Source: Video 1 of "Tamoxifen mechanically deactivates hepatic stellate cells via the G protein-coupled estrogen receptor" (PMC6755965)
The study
The authors treat cultured, activated primary human hepatic stellate cells (fibroblast-like liver cells involved in fibrosis) with tamoxifen, other estrogen receptor ligands, receptor antagonists or siRNA, and test their mechanical behaviour, including movement on substrates of varying stiffness.

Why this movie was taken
It is the control, without tamoxifen, for the 10-day treatment series; companion movies show tamoxifen alone or with a receptor antagonist. Cells are on a polyacrylamide gel of dual rigidity. A bar below the image marks the soft side at right and the stiff side at left, with an arrow pointing from soft to stiff. Single greyscale panel, apparently transmitted light; no fluorescent marker is mentioned. The printed clock runs from 00:00 to 04:45, most likely hours:minutes (the paper tracks cells over 5.5 h), so about 15 min per frame over 20 frames. No scale bar is seen in the first and last frames.

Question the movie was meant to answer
Does an untreated stellate cell move on a gel with a stiffness gradient, and if so, in which direction and how far?

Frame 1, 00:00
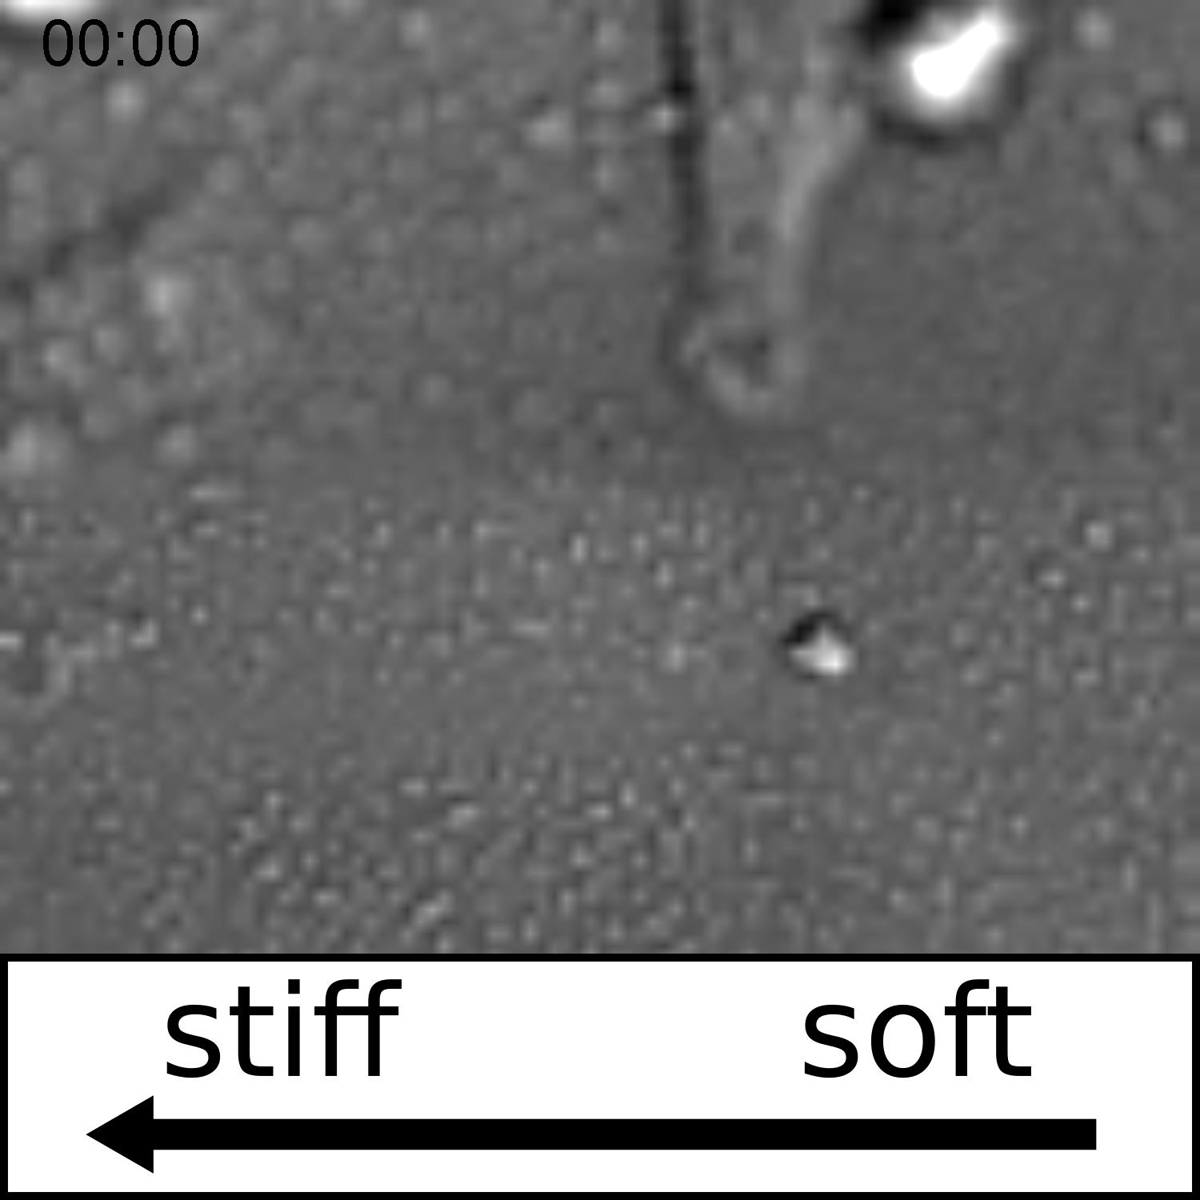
An activated hepatic stellate cell, the contractile, myofibroblast-like cell that lays down scar matrix in fibrotic liver, sits on a polyacrylamide gel that is soft on one side and stiff on the other. In mesenchymal cells generally, integrin adhesions couple the matrix to actin, and myosin II pulls through them. Stiff matrix resists that pull, which lets adhesions mature through talin and vinculin and supports Rac-driven protrusion, whereas soft matrix yields and adhesions turn over. A cell straddling a gradient can therefore move toward the stiffer side, which is durotaxis. This untreated cell tests whether that sensing and force-generating machinery works before tamoxifen is added to the comparison.

At the start, the likely cell is a narrow, spindle-like body that enters from the edge of the field and ends in a blunt, rounded tip, with its long axis lying roughly across the stiffness gradient. It shows no obvious broad lamellipodium toward the stiff side, so it has no visible commitment to either direction. Its low contrast suggests it is thin and spread on the gel, unlike the compact, highly refractile body beside it, probably a rounded cell or debris. Adhesions, actin and traction are unlabelled, and one frame cannot show movement.

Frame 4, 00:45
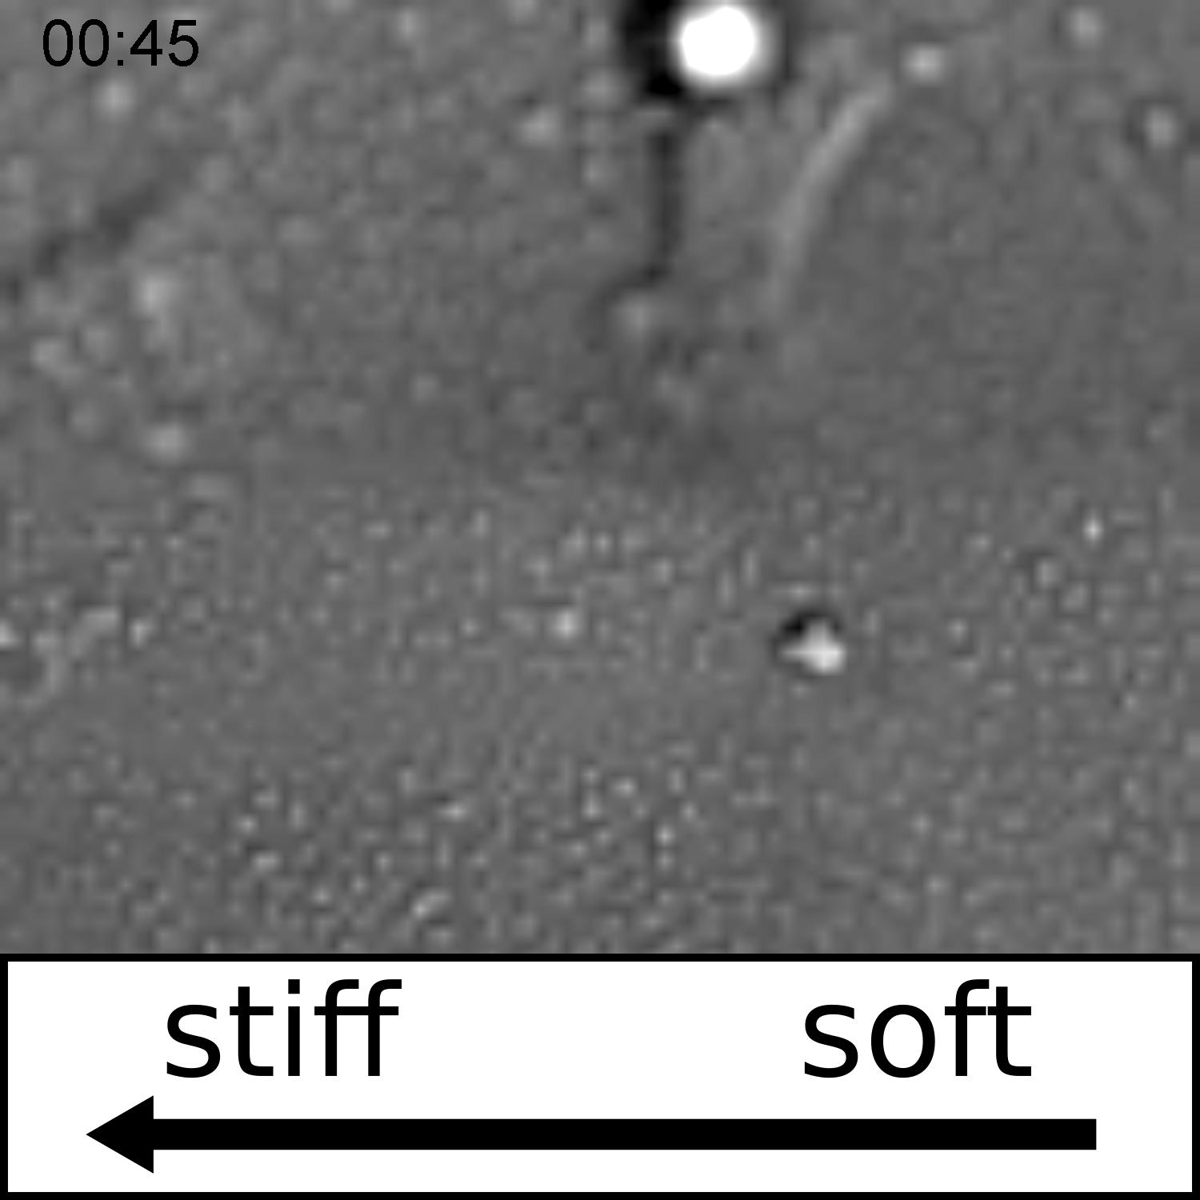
The spread cell is remodelling its free end, with a slight bias toward the stiff side. The blunt tip first broadens, then its rounded outline breaks up, and by 00:45 a small lobe protrudes on the stiff-facing side, by about 6% of the field width. The soft-facing margin stays roughly in place along the forward part and fades near the tip, but nearer the field edge it bends softward by about half as much. The lobe moves farther than the fixed particle on the gel, so drift does not explain it. New adhesions may be holding better on the stiff side, but the cell is partly fanning both ways, and this does not yet amount to whole-cell durotaxis.

The larger displacement belongs to the refractile body, assuming it is the same one throughout. It moves from the soft side onto the spread cell's territory, in two long steps and then a short one, and becomes rounder. That weakens the idea of fixed debris. Its roundness suggests a weakly attached or rounded cell, perhaps carried by the spread cell or by fluid, so its stiffward movement alone is not evidence of traction-based stiffness sensing.

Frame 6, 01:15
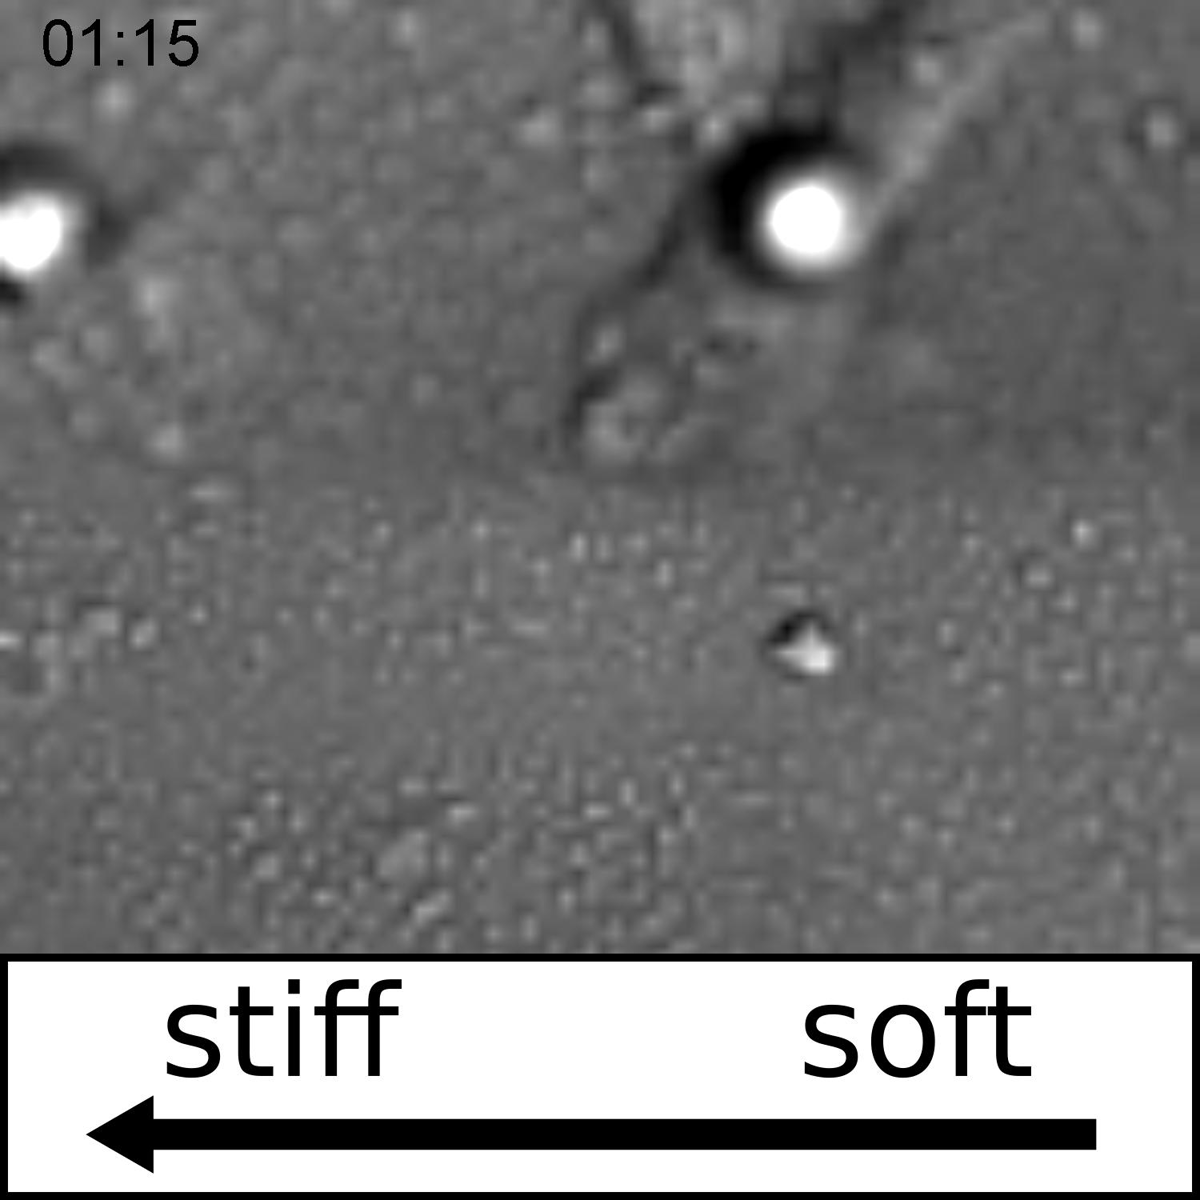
The spread stellate cell is extending its free end and swinging its long axis to lie more along the gradient, with the leading tip on the stiff side. The small lobe of 00:45 grows through an irregular, ruffled stage into a broad, granular front by 01:15, farther from the body and somewhat stiffward, well beyond the slight shift of the gel particle. Actin assembly probably drives this advance, while myosin pulls on new adhesions. Yet nearer the field edge both margins shift softward, by roughly 5-7% of the field width and mostly by 01:00, so the cell is pivoting and spreading, not clearly translocating; most extension runs across the gradient.

By 01:00 a second, tapering process also reaches in from the field edge on the stiff side and meets the cell's stiff-facing margin, and by 01:15 it is granular. Its outer edge starts where the cell's own margin used to meet the field edge, so it may be a second rear arm left anchored as the body pivots away. The tip of a neighbouring cell is the alternative, and would make this a cell-cell contact.

A refractile body now sits over the cell, and another has appeared at the far stiff side. If the first is the earlier body, its stiffward drift has reversed, which further weakens a durotactic reading.

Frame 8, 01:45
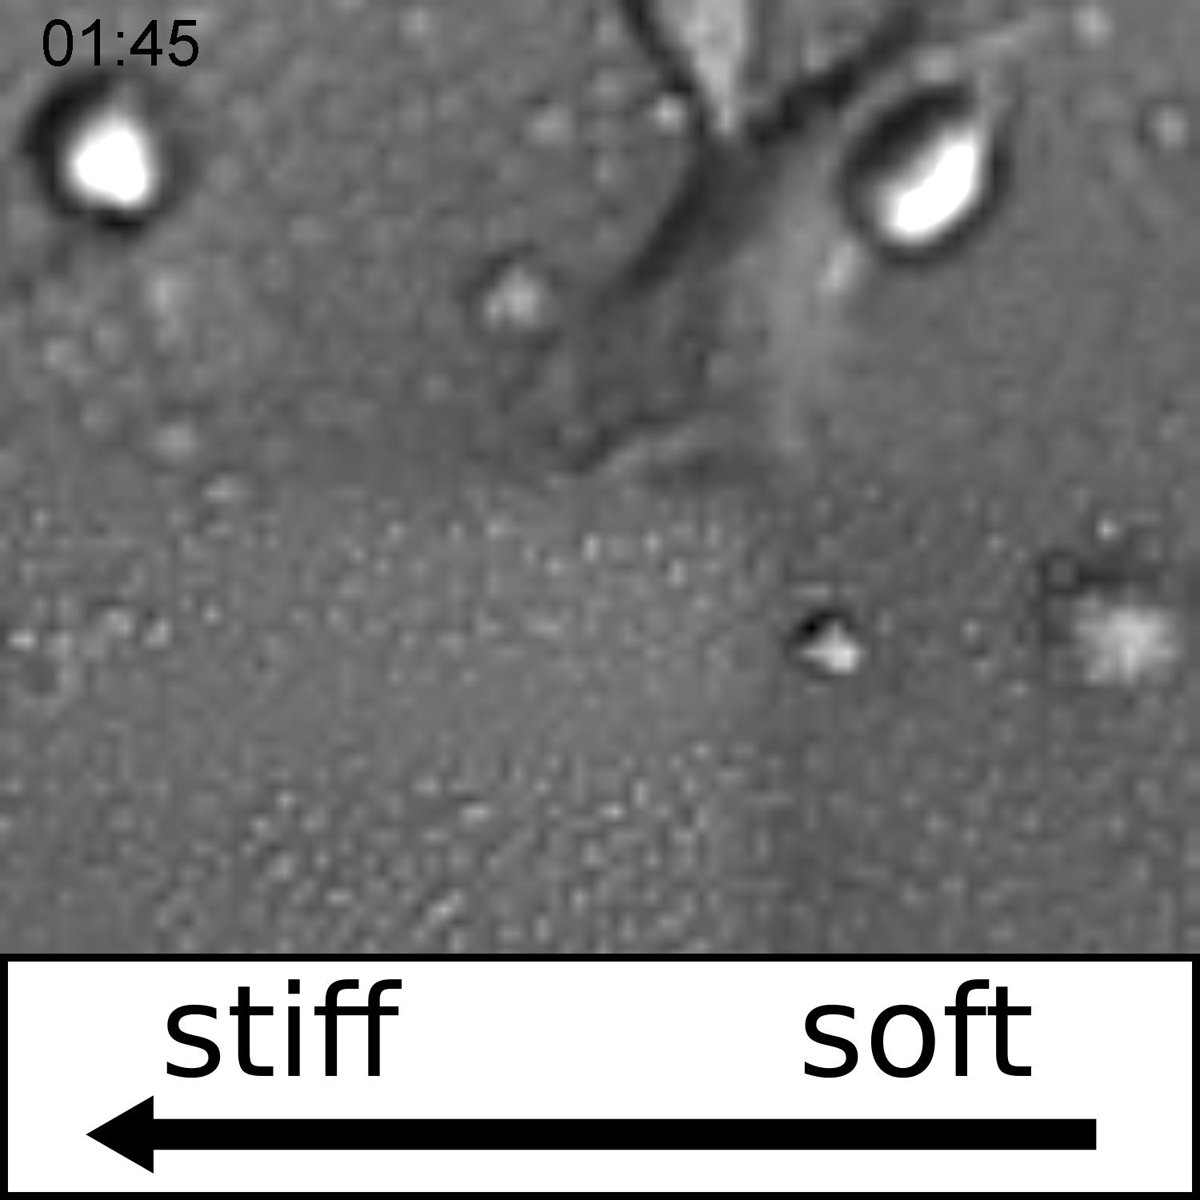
The stellate cell is now spreading its free end into a thin, fan-like lamella rather than travelling up the gradient. At 01:30 the front is rounder and bulges slightly stiffward. By 01:45 most of its granules have cleared, a ridge resembling a ruffle lies just behind the leading edge, and a narrower dark neck connects the fan to the rear. Actin turnover with some protrusions failing to anchor could produce such a ridge. The tip gains almost no ground and the soft-facing margin stays extended, so the earlier stiffward bias has not become net movement.

The neck begins at a fork, where the tapering process on the stiff side still meets the cell and now ends in a sharp point. The outline therefore stays Y-shaped, either because this cell has two anchored rear arms or because a neighbour touches it. Two rear anchors, or a contact, would both help to hold the cell in place.

Both refractile bodies shift softward, mostly after 01:30 and well beyond the small softward shift of the gel particle, while blurred material appears on either side of the cell. This shared motion suggests loosely held bodies carried by medium, although the one near the cell has elongated beside its soft-facing margin and may be tethered there. Neither supports durotaxis.

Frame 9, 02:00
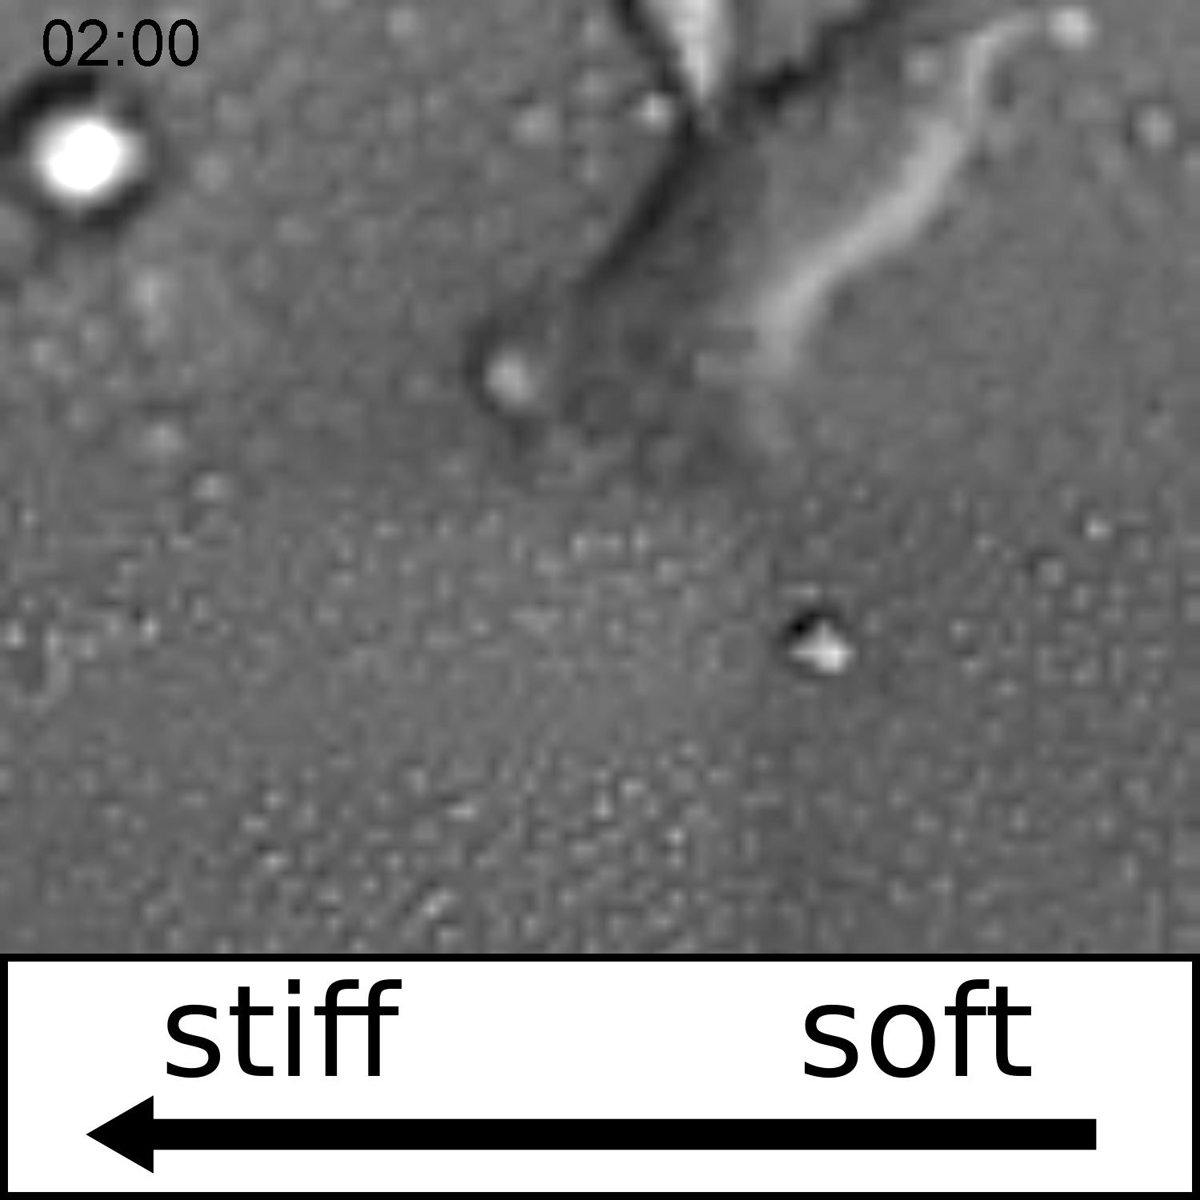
The stellate cell is shifting its forward body slightly stiffward while its soft-facing side becomes a sharply defined edge. The stiff-facing border of the neck advances beyond the small stiffward shift shared by the gel particles. The soft-facing margin roughly keeps pace with that background shift, so this is local widening rather than whole-cell durotaxis. The bright, continuous soft-side edge may be a thickened or tensed cortex, with actomyosin pulling between anchored points, though the departure of the refractile body could simply have exposed it. The tapering process on the stiff side still meets the cell at the fork, so the cell remains held, or touched, there.

The ridge behind the front has gone without a clear gain at the tip, which fits a transient ruffle that flattened or was reabsorbed. A granule that lay just outside the visible stiff-facing margin at 01:45 now sits farther tipward, at the front's stiff-side corner with a dark rim around it. If it is the same one, the lamella may have caught a loose particle, so its path says little about actin flow inside the cell.

The body beside the cell and the blurred material on the soft side have both disappeared, which weakens the earlier tethering idea and favours loose, suspended objects.

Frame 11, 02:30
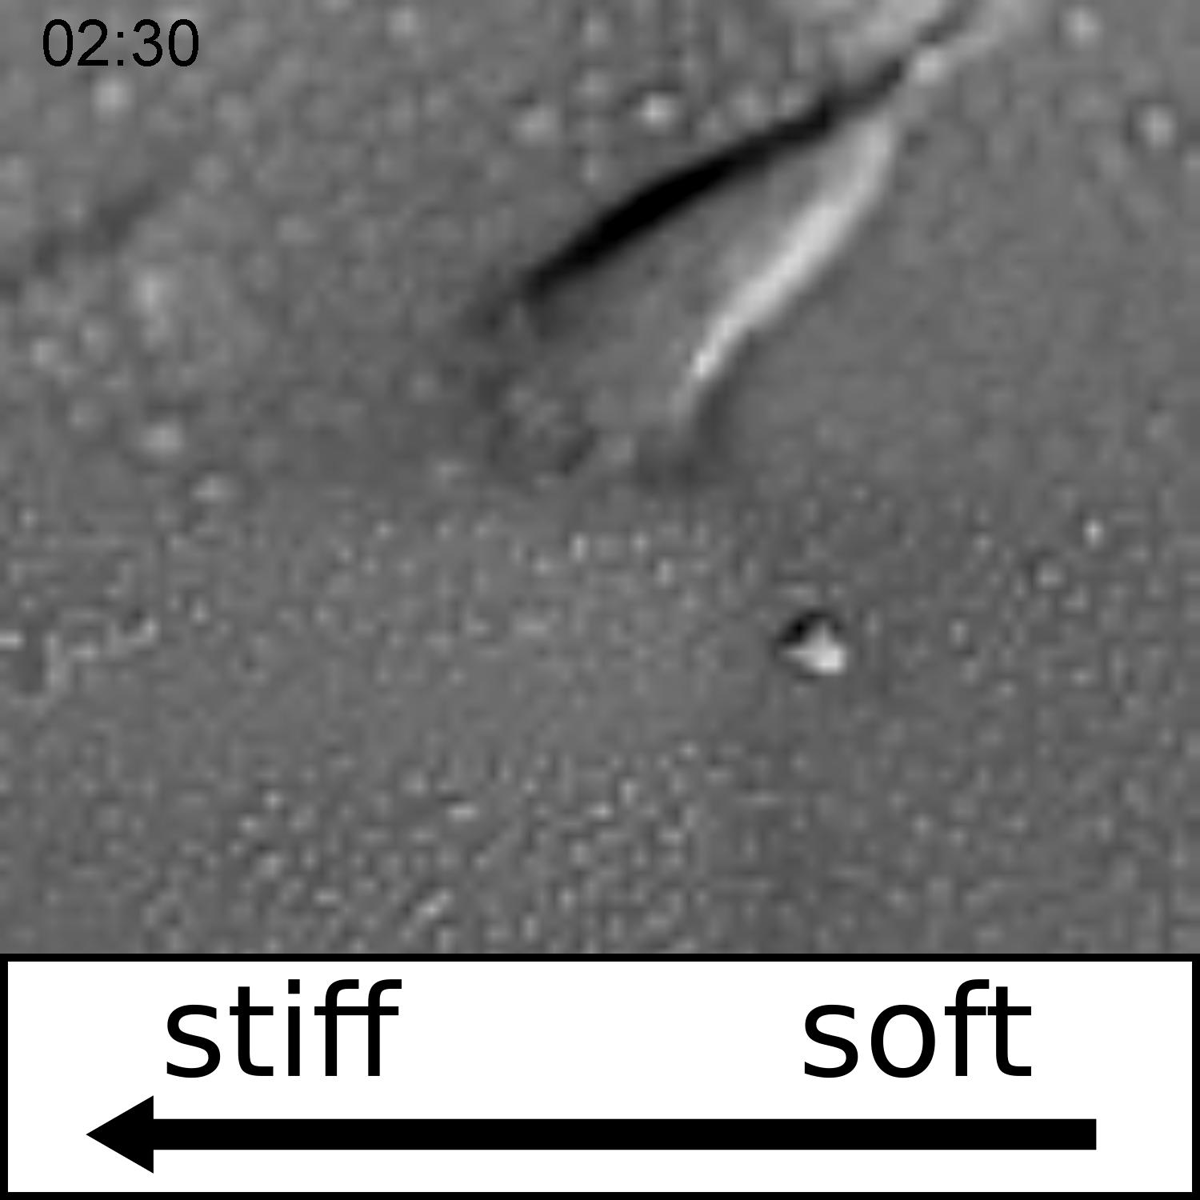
The stellate cell is now polarising along the gradient, with a broad front toward the stiff side and a rear drawn into a thin tail on the soft side. This is the clearest durotaxis-like step so far. By 02:15 the tapering process at the fork has gone, leaving a single taper. The soft-facing margin moves stiffward by about 5% of the field width along the body by 02:30, many times the net shift of the gel particle. Its forward part moves first, by 02:15, and its rear mostly afterwards.

The leading edge gains almost nothing, so the body's stiffward shift comes mainly from rear retraction. Myosin II contraction and release of weaker adhesions on the soft side, while the stiff-side adhesions hold, would explain this, but neither is labelled. The order suggests another trigger. If the lost process was a second rear arm, its release would leave one tail and set the axis. If it was a neighbour, breaking contact could itself redirect the cell, as contact does in other cultured cells (PMC2927909). Simple contraction remains possible; renewed front advance would favour migration.

Both long margins are straighter and higher in contrast, consistent with a thicker, tensed body. The granule at the front has broken up or been absorbed, and the far refractile body has disappeared, fitting a loose object.

